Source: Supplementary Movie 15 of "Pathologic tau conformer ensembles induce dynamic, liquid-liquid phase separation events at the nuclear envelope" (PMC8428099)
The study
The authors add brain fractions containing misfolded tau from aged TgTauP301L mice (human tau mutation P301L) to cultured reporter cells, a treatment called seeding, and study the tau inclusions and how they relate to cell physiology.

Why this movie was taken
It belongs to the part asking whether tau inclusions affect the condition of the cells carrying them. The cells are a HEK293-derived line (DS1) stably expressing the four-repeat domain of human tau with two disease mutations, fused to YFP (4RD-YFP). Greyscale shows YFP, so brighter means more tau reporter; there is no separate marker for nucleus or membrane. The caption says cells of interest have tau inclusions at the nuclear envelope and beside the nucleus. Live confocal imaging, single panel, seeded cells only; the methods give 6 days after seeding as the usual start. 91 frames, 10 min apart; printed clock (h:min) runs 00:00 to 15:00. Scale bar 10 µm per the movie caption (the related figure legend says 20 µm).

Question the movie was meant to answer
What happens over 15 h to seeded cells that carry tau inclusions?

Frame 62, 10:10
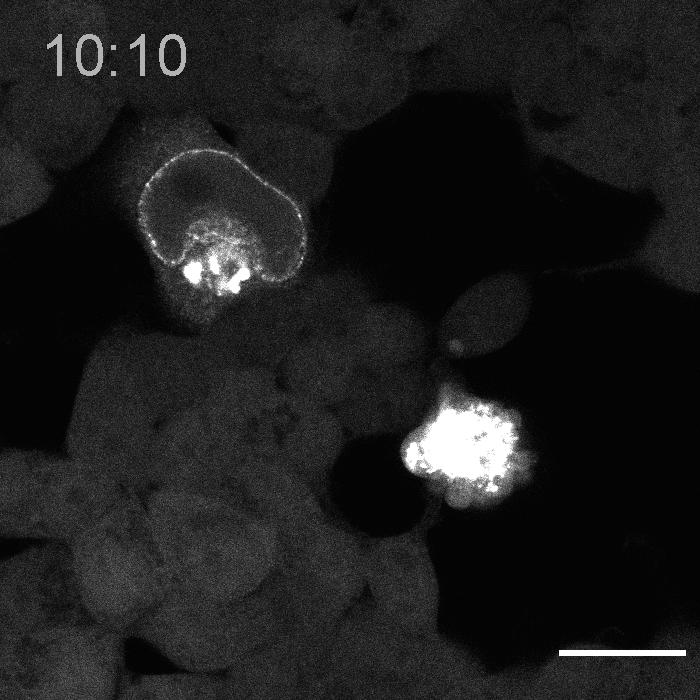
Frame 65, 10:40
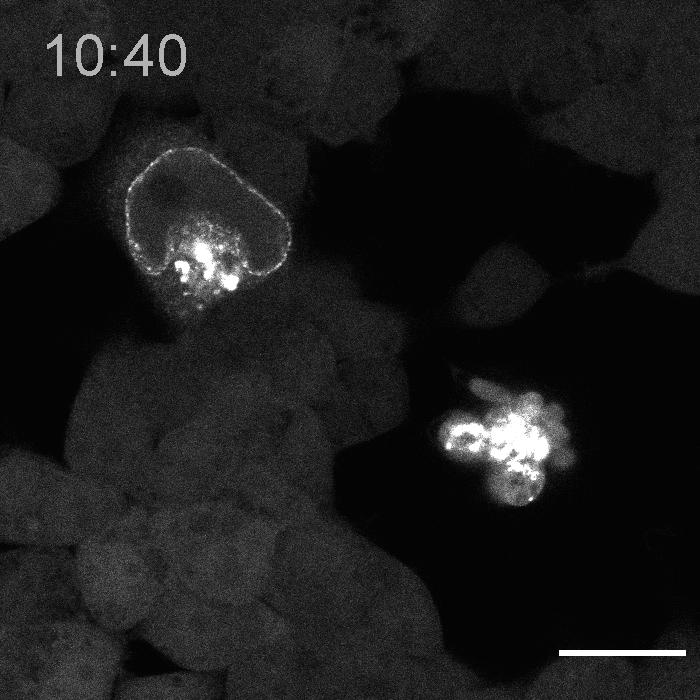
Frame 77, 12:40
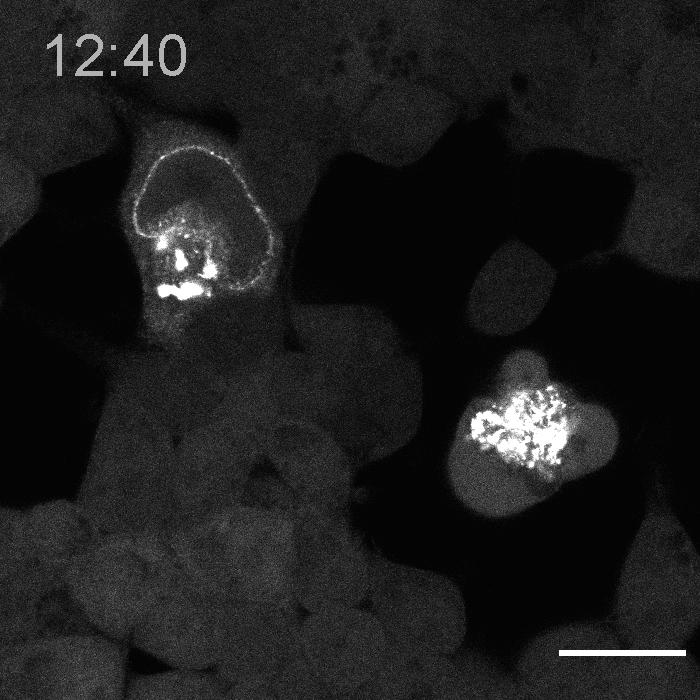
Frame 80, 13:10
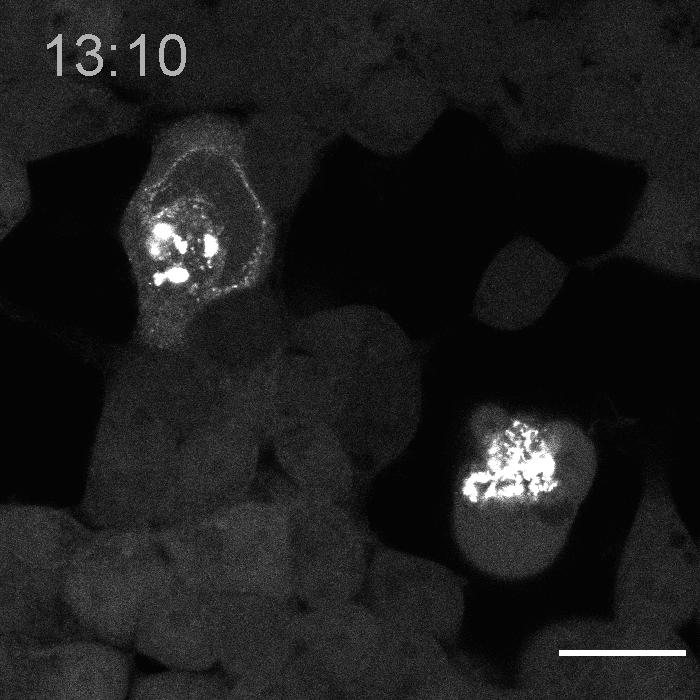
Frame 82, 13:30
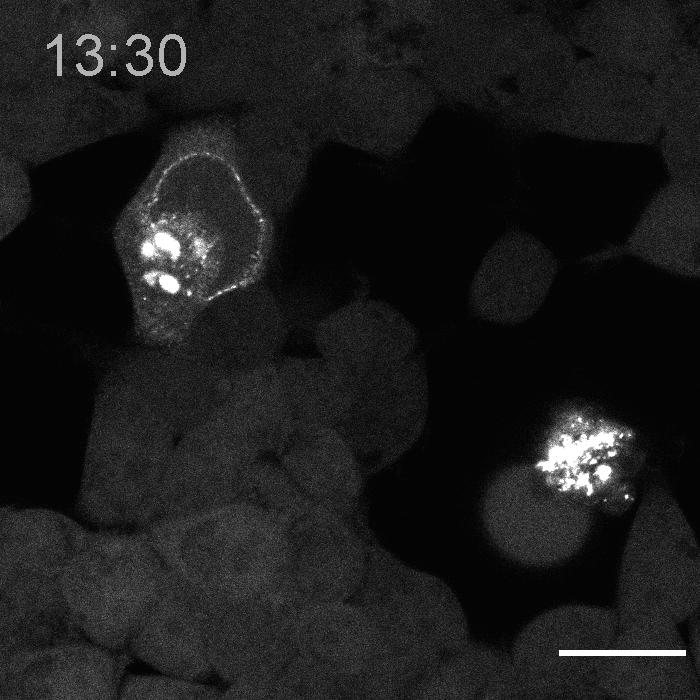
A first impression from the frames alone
A reporter-bright spot may stay on a healthy neighbour's edge for over an hour. At 11:00 (frame 67) a small bright sphere sits on the neighbour's border, toward which a thread from the dying cell points. The notes treat it as one moment. A similar spot is on the same border at 12:00 (frame 73) and 12:20 (frame 75), shifting only slightly. If it is one object, a vesicle from the dying cell was bound or taken up rather than drifting by. That would be a possible route for passing tau reporter, and perhaps seeds, from a dying converted cell to a recipient. In these frames the spot looks like diffuse reporter rather than a dense inclusion, so transfer of aggregate is inference. The identity of the spot between frames is not certain.

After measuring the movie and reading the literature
Dying cell: brief bright specks on neighbours
Beside a dying cell full of tau clumps, small reporter-bright blobs appeared briefly on two nearby clump-free cells, but the spot said to stay for over an hour was seen as two short appearances with a half-hour gap, and uptake was not shown.

The claim needed one bright object to remain on a healthy neighbour from frame 67 to 75. It fails that test as seen in this movie: 3 of those 9 frames show no discrete spot (70-72), and frame 74 shows a streak. What remains is 3 brief appearances on 2 neighbours of 1 dying cell.

The spots are real. At frames 67, 73 and 75 they stand 0.85-0.96 of cell-body level above local background; a control window reaches 0.30. In control Movie 6, 0 of 75 frames contain a spot, while the same detector fires in every frame of Movies 7 and 8.

On the sheet neighbour a spot appears at 67, moves 2.6 um by 68 while the border barely moves, and fades by 69. A smaller spot appears at 73, a streak beside a thread from the dying cell at 74, and a round spot again at 75, 3.6 um away. It is faint at 76, then gone. Local excess falls to 449 and -684 at 71 and 72. A single object leaving and re-entering focus cannot be excluded, and some excess remains at 70.

A second neighbour, missed by the first reader, carries a spot at frames 60-63 and the spot retreats with the cell. Fitted signal stays steady over 61-63 while the spot broadens, as for one object leaving focus, but aperture photometry did not stay constant, and co-movement could be compared in only one step.

Best reading: thread tips or shed fragments of the dying cell lay against neighbours and crossed a thin focal plane. Threads and fingers reach the border in several frames, and brightness resembles diffuse reporter in blebs rather than saturated inclusions. Origin is inferred. Uptake, aggregate content and seeding are untested; they need z-stacks, a membrane dye and differently labelled recipients. No inclusion developed in the sheet neighbour by frame 91, under three hours later.

Death may not be the cause. The living left-hand cell leaves a similar speckled patch at frame 11, gone at frame 12. In Movie 8 a living inclusion cell leaves fragments on neighbours for hours.

The paper describes Movie 15 only as apoptosis with apoptotic bodies. Elsewhere it reports thread-linked transfer and warns that one plane can make it resemble a droplet being phagocytosed. Vesicles left by retracting apoptotic cells and taken up by phagocytes are published. What is left as new is one unreported instance of known behaviours, of modest interest.

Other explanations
1. One bound or engulfed fragment persisting 80 min, out of focus at f70-72. For: f68-69 enlarged and blurred inside the outline, residual excess at f70; f75-76 roughly follows the lower border. Against: excess 449 and -684 at f71-72, different size and fitted signal (11048 vs 5722 and 6383), streak at f74, loss by f77. Probability 0.12.
2. Brief uptake of at least one fragment (overlaps the above and the best explanation; inside vs outside not testable). Probability 0.2.
3. Uptake then quenching of acid-sensitive YFP: darker vacuole-like patch near the site, f79-84. Against: dark areas precede the last spot, the trace jumps and hits the ROI edge, no track links them. Probability 0.06.
4. Neighbour's own folds or overlapping edges. For: fan of dim material at f74. Against: spots 2.2-2.5 times body level; control Movie 6 has 0 of 75 frames. Probability 0.08.
5. Ordinary shedding by an inclusion-bearing cell, unrelated to death. For: f11 patch from the living left cell; Movie 8. Differs from the best explanation only in cause; not separable with 1 dying cell.
6. Noise or display artefact: probability 0.02.

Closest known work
Nearest opened: PMC8428099 itself (passages, figures): same cells, thread-linked transfer between living cells plus the focal-plane warning; donor not dying.
PMC12528690 (passages read): retracting apoptotic adherent cells leave strands that round into about 2 um vesicles, engulfed by phagocytes and able to pass virus; no tau, and the footprint is on the substrate.
PMC4490561 (passages read): beaded apoptopodia shed apoptotic bodies in monocytes; not found in the neuronal, squamous or cervical epithelial lines tested, so that label may not fit HEK cells.
PMC7721367 (passages read): tau RD-YFP aggregates transfer through nanotubes/contact; no dying donor in passages returned.
Not opened, abstracts only: PMC5712531, PMC8085119 (non-professional engulfment), PMC8528424 (microglia eating live tau neurons).
Left as new: only that, beside one dying tau-inclusion HEK cell, reporter-bright specks briefly sat at two neighbours; no such case was returned by my six searches.

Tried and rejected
- Whole-ROI trace is contaminated by the dying cell's arm at f68-72; replaced by local photometry.
- Gaussian fit failed at f69 and is unreliable at f68.
- Oval-cell segmentation merged with the sheet at f57, 60, 61, limiting the co-movement test.
- First low-threshold enumeration returned mostly bright-cell structure.
- Later automatic counts after death are mostly the dying cell's own blebs, so they were not used as a count of specks; f63, 68, 69, 74 and 76 fall below that detector's strict limit or are missed and rest on local measures and viewing.
- Dark-vacuole trace could not test quenching.
- Several bleb sample points missed; only f70, 72, 75 and 85 used.
- Pre-death scan excluded the area round the right cell, so the oval neighbour has no automatic pre-death test.

